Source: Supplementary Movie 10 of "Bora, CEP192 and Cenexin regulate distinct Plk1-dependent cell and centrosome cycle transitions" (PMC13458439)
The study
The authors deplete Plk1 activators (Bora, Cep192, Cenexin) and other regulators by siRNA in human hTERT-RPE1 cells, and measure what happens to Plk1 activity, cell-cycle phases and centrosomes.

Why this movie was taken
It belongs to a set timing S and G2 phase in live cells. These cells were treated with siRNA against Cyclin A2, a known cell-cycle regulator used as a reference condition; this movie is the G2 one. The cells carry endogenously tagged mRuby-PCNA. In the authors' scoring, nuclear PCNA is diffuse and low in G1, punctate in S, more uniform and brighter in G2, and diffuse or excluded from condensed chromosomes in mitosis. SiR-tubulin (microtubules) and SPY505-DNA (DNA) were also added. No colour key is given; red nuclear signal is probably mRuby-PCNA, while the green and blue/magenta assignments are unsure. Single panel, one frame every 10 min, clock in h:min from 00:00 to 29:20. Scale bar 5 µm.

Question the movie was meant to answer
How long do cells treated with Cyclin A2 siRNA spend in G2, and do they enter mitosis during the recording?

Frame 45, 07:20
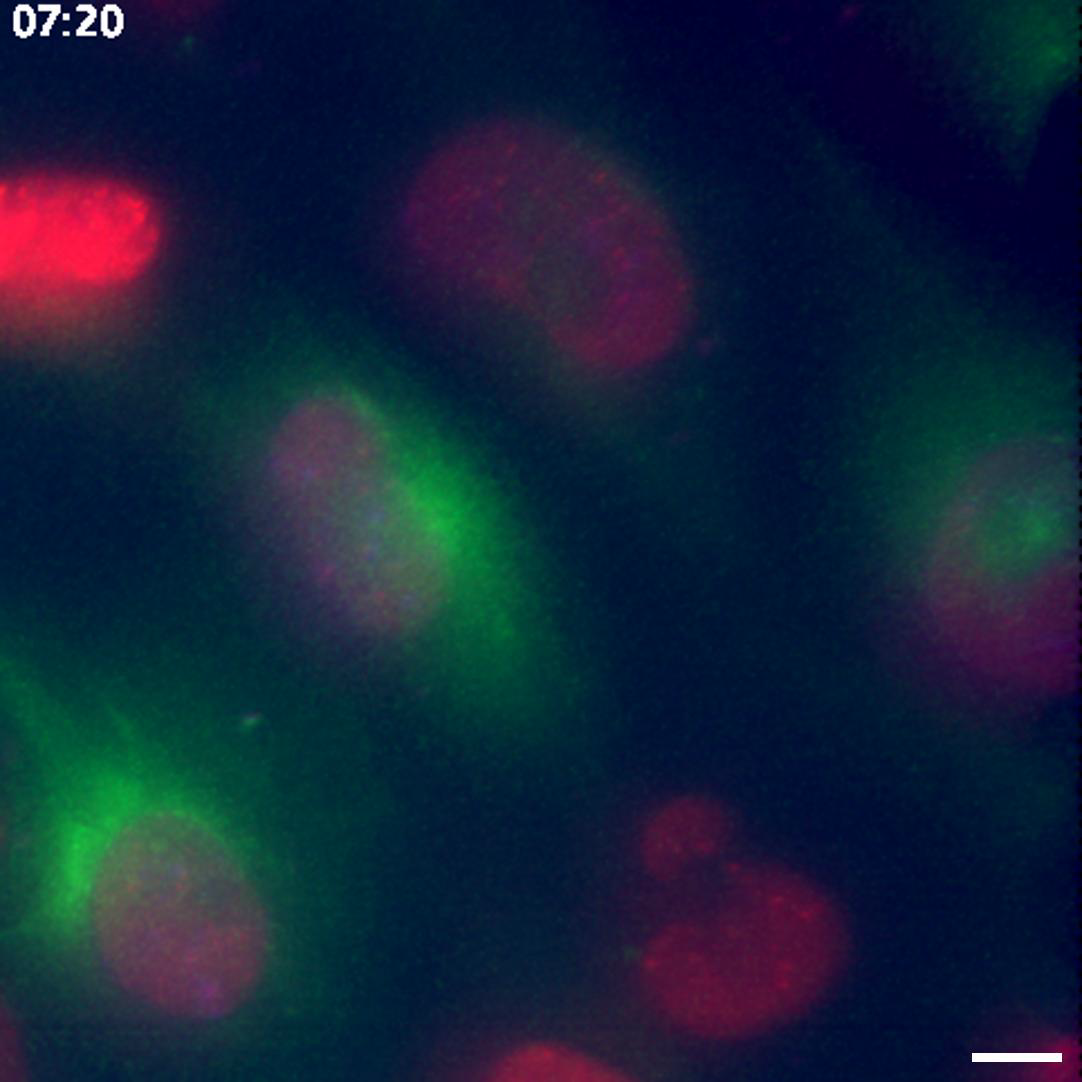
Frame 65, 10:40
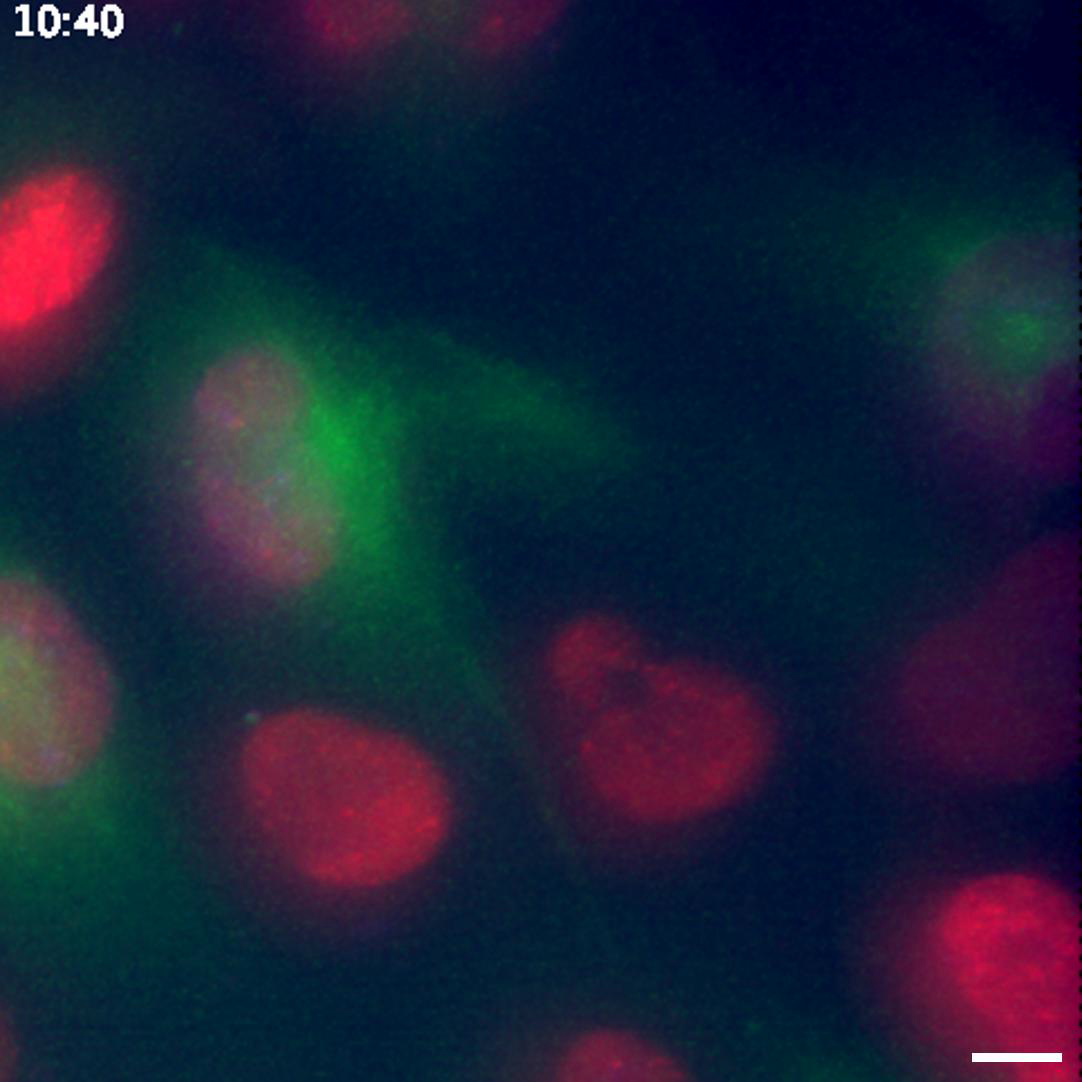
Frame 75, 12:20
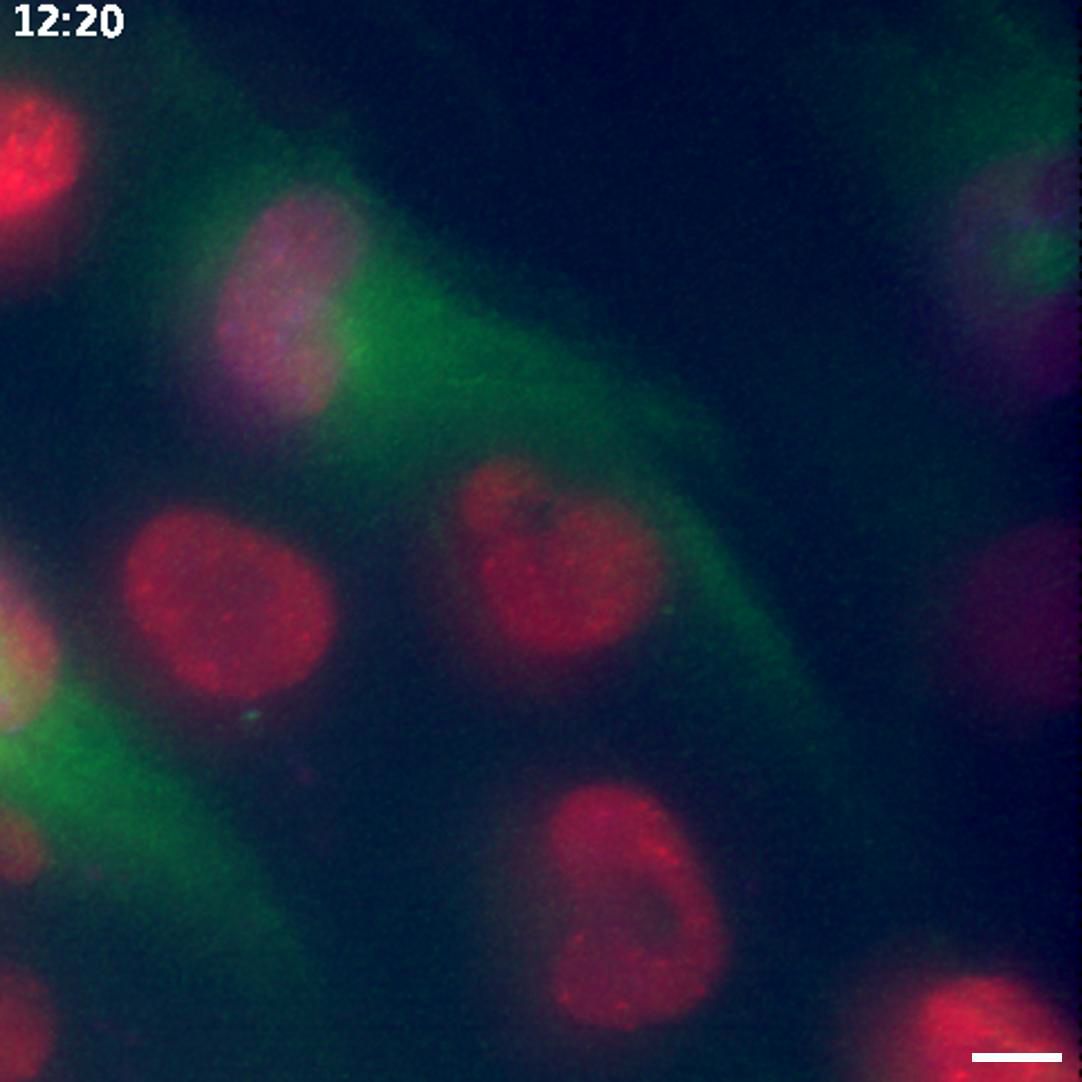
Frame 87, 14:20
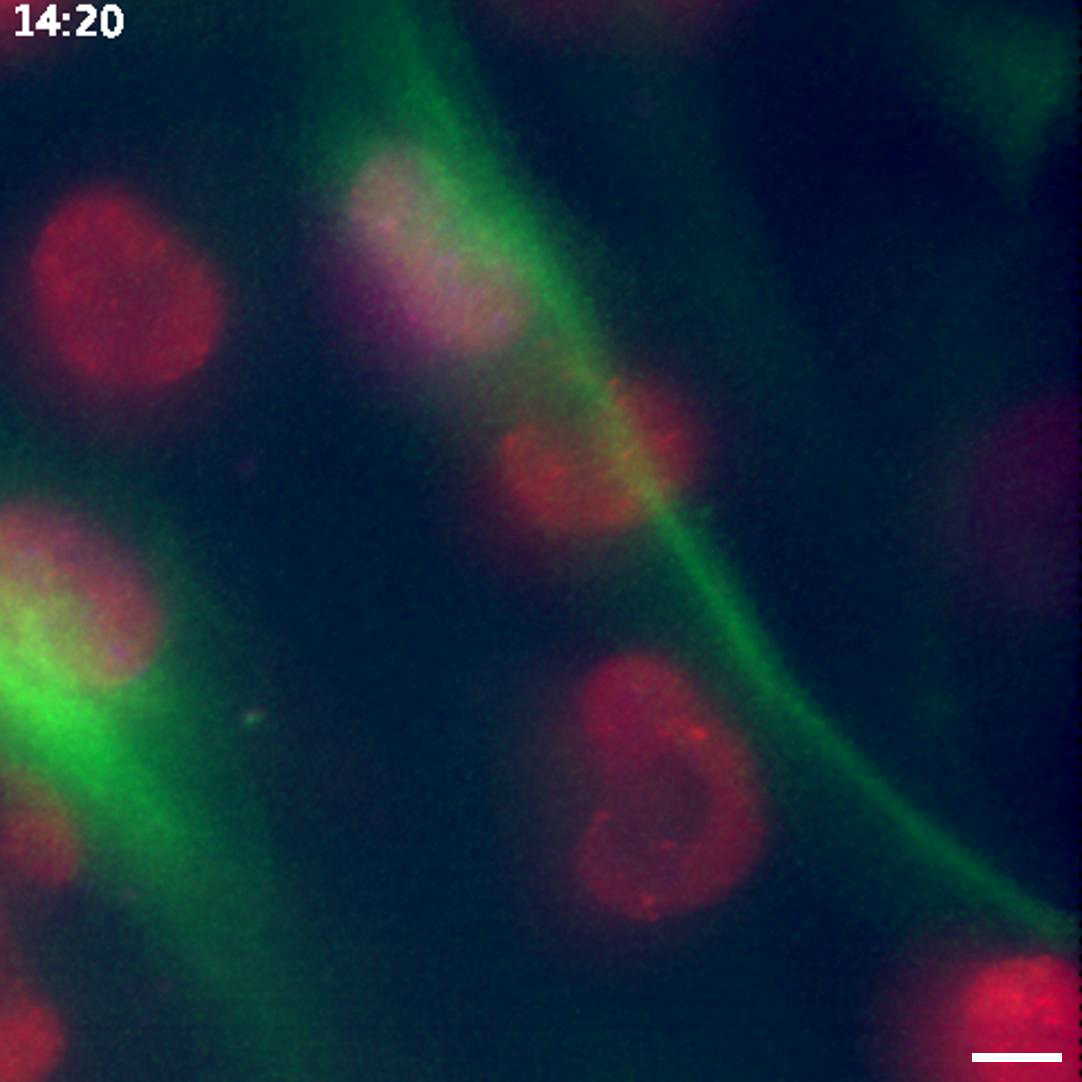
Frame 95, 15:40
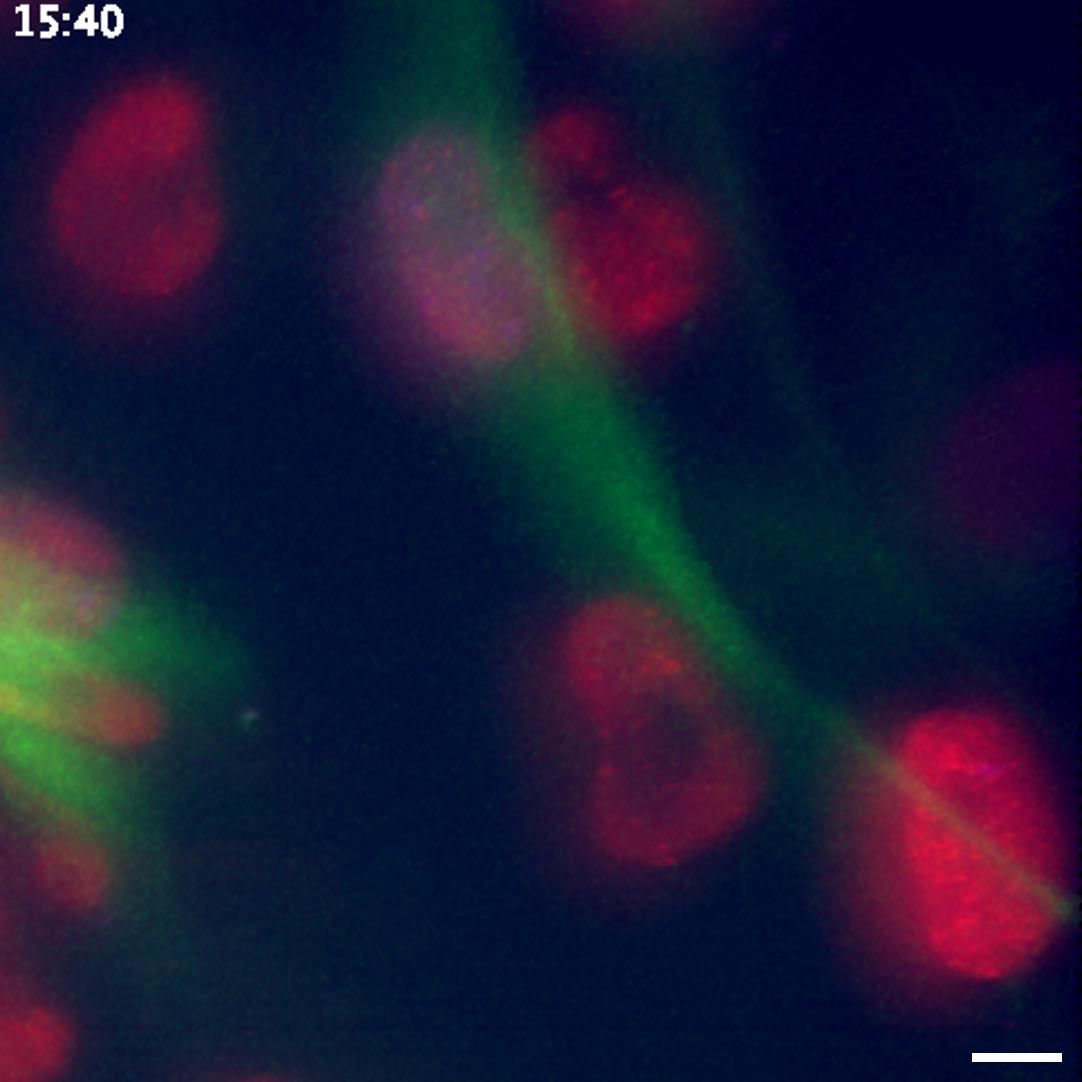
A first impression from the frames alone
The non-dividing cell is also among the most heavily dye-loaded, so its arrest may be partly caused by the dyes. The frames show two kinds of cells. The central cell and the newcomer have strong tubulin signal and a DNA-dye tint with modest PCNA, while most neighbours have strong PCNA and almost no visible tubulin. From established knowledge, SiR-tubulin is taxane-based, DNA dyes of the Hoechst family can cause damage and G2 delay at high dose, and drug pumps make uptake uneven between cells. The central cell's tight cable of several tens of micrometres at 13:20 to 14:20 could be ordinary migration or taxane-type bundling. My inference is that the cell easiest to follow may be biased toward dye-induced arrest, so 24 h 10 min need not come from Cyclin A2 loss alone. Alternatively, the two classes are different cell states or differ in focus.

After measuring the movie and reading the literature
The followed arrested cell is unusually dye-rich
The cell shown as stuck before division does hold several times more of both live-cell dyes than most neighbours, but nothing in the movies shows that the dyes hold it there, and loss of Cyclin A2 is the better explanation.

The decisive tests are missing: no dye-free arm, no efflux inhibitor, no per-cell dose plot of dye against G2 length. What follows is therefore a check of the staining and a judgement on the cause.

Seen. Three cells in this movie, including the followed one, hold much more dye than the rest. Across 39 track fragments, the five dye-rich ones have a DNA-dye signal of 28.5 units against 3.2 in the other 34, and perinuclear tubulin of 107 against 28.5, while PCNA is nearly equal, 85 against 77. Similar PCNA means that focus alone cannot explain it. The first reader's statement that neighbours have stronger PCNA holds only for a few nuclei. The two dyes vary together here and in 2 of 5 other movies, but the trend fades among dye-poor fragments (rho 0.33, P=0.06) and nuclei are counted repeatedly. Drug pumps are a possible, untested mechanism.

Not shown. None of the three dye-rich cells divides in view, but only the central one is seen for long. A dye-poor C-shaped nucleus is also undivided for 16.5 h, another dye-poor object for 9.5-10 h and an intermediate bright nucleus for 13 h. The dye-poor ones may be in G1, so they weaken the dye idea only a little. A compact body at frames 175-177 might be a dye-poor mitosis, which would favour it. In the control movie the followed cell is richer in DNA dye than most neighbours, though not in tubulin dye, and forms a spindle at 4:30; in the siBora movie the followed cell is dye-poor and still takes 16:50. That is one cell each.

The strongest argument is the paper's own counts: 95% of Cyclin A2-depleted cells (n=69) did not enter mitosis, while controls (n=83) in the same dyes spent 4.59 h in G2. Cyclin A2 loss is independently known to delay cells, with partial rescue. The tubulin cable looks like the tail of a migrating cell.

The caution is already in print: SiR-Hoechst delays or arrests RPE1 cells in G2 at 0.25-1 uM, with a modelled arrest of 6.9% at 0.25 uM. Here another conjugate was used at 100 nM. The source paper shows this cell in PCNA only and the passages read do not discuss dye load.

Verdict: the staining difference is real for three cells; that it contributes to the arrest is unsupported and not excluded; Cyclin A2 loss as main cause is about 88% likely. Plotting dye load against PCNA-based G2 length in the existing recordings would test the rest.

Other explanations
A. Dyes are the main cause. FOR: SiR-Hoechst arrests or delays RPE1 in G2 at 0.25-1 uM. AGAINST: control G2 is 4.59 h in the same dyes (n=83); the modelled RPE1 arrest at 0.25 uM was 6.9%, against 95% here; dye here is another conjugate at 100 nM. About 3%.
B. Dyes add a minor share in the most loaded cells. FOR: plausible; 0 of 3 dye-rich cells divides. AGAINST: no dose relation shown; Movies 8 and 19 go the other way, one followed cell each. About 15%, not excluded, can coexist with the main reading.
C. The most stained cell was chosen as example. FOR: this movie. AGAINST: Movie 19's followed cell is dye-poor; G2 was scored from PCNA. No formal randomisation or blinding is stated, so bias in examples is possible. About 15%; its effect on Fig. 3E cannot be tested.
D. Focus or stacking. FOR: nuclei blur and overlap late. AGAINST: equal red with 6.6-fold different blue. About 10% as main cause of the two classes.
E. Arrest, cell size or age changes dye retention (reverse causation). FOR: not excluded; blue rises mildly. AGAINST: already high by frames 13-27. About 15%.
F. Taxane-type bundling by SiR-tubulin. FOR: a tight cable. AGAINST: it widens into a migrating shape within hours. About 5%.

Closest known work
Nearest: PMC5962532 (opened). Same: a Hoechst-based live DNA dye, RPE1, G2 delay or arrest at 0.25-1 uM. Differs: population dose, another conjugate, no Cyclin A2 loss. Left as new: only the descriptive point that in this data set 3 cells in one field hold both dyes several-fold above neighbours.
PMC10509460 (opened): nanomolar SiR-DNA plus light gives chromatin bridges, RPE-1 included; verapamil used for U2OS and DLD1. Mitotic defect, not G2.
PMC7812317 (opened): Cyclin A2 siRNA delays the cycle and is partly rescued; explains the arrest without dyes.
PMC5381900 (abstract only): ABCG2 pumps out Hoechst 33342.
No paper found on SPY505-DNA toxicity or joint SiR-tubulin/DNA-dye retention in RPE1; the searches were few.

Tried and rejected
- Chaining fragments gave 15 of 33 dye-poor, 4 of 18 intermediate and 2 of 10 dye-rich chains lasting 4.6 h or more. Not usable as cell counts: the dye-rich chains belong to 3 cells, and the image check shows that chain 93 and the C-shaped chain are two lobes of one nucleus; chains 125 and 128 may be a bilobed pair.
- The bright-nucleus track has one jump of 50 px at a track join; the pictures show the same nucleus, which sits beside the central cell, so its green and some blue may be spill.
- Movie 8 as a dyed control: the followed cell's blue (45-78) exceeds neighbours (24-37) in most frames, but at frame 27 another neighbour reaches 62.5 and its tubulin (24-40) is not above all neighbours (up to 46). So it counters the DNA-dye idea weakly and the SiR-tubulin idea hardly at all.
- Movie 19: followed cell blue 4-5 against 14-16 for a neighbour, green equal (6 against 5-6); G2 16:50 under siBora, another cause of delay. Absolute dye units are not comparable between movies.
- Frames 175-177: a compact PCNA-bright, weakly dyed body with a round tubulin shell: dye-poor mitosis or death, not counted. If mitosis, it would be 1 dye-poor division against 0 of 3 dye-rich, which would favour the dye idea.
- Magenta body at frames 119-136: probably drifting dead debris, not counted.
- First segmentation merged background in Movies 19 and 26; only Movie 26 was redone.

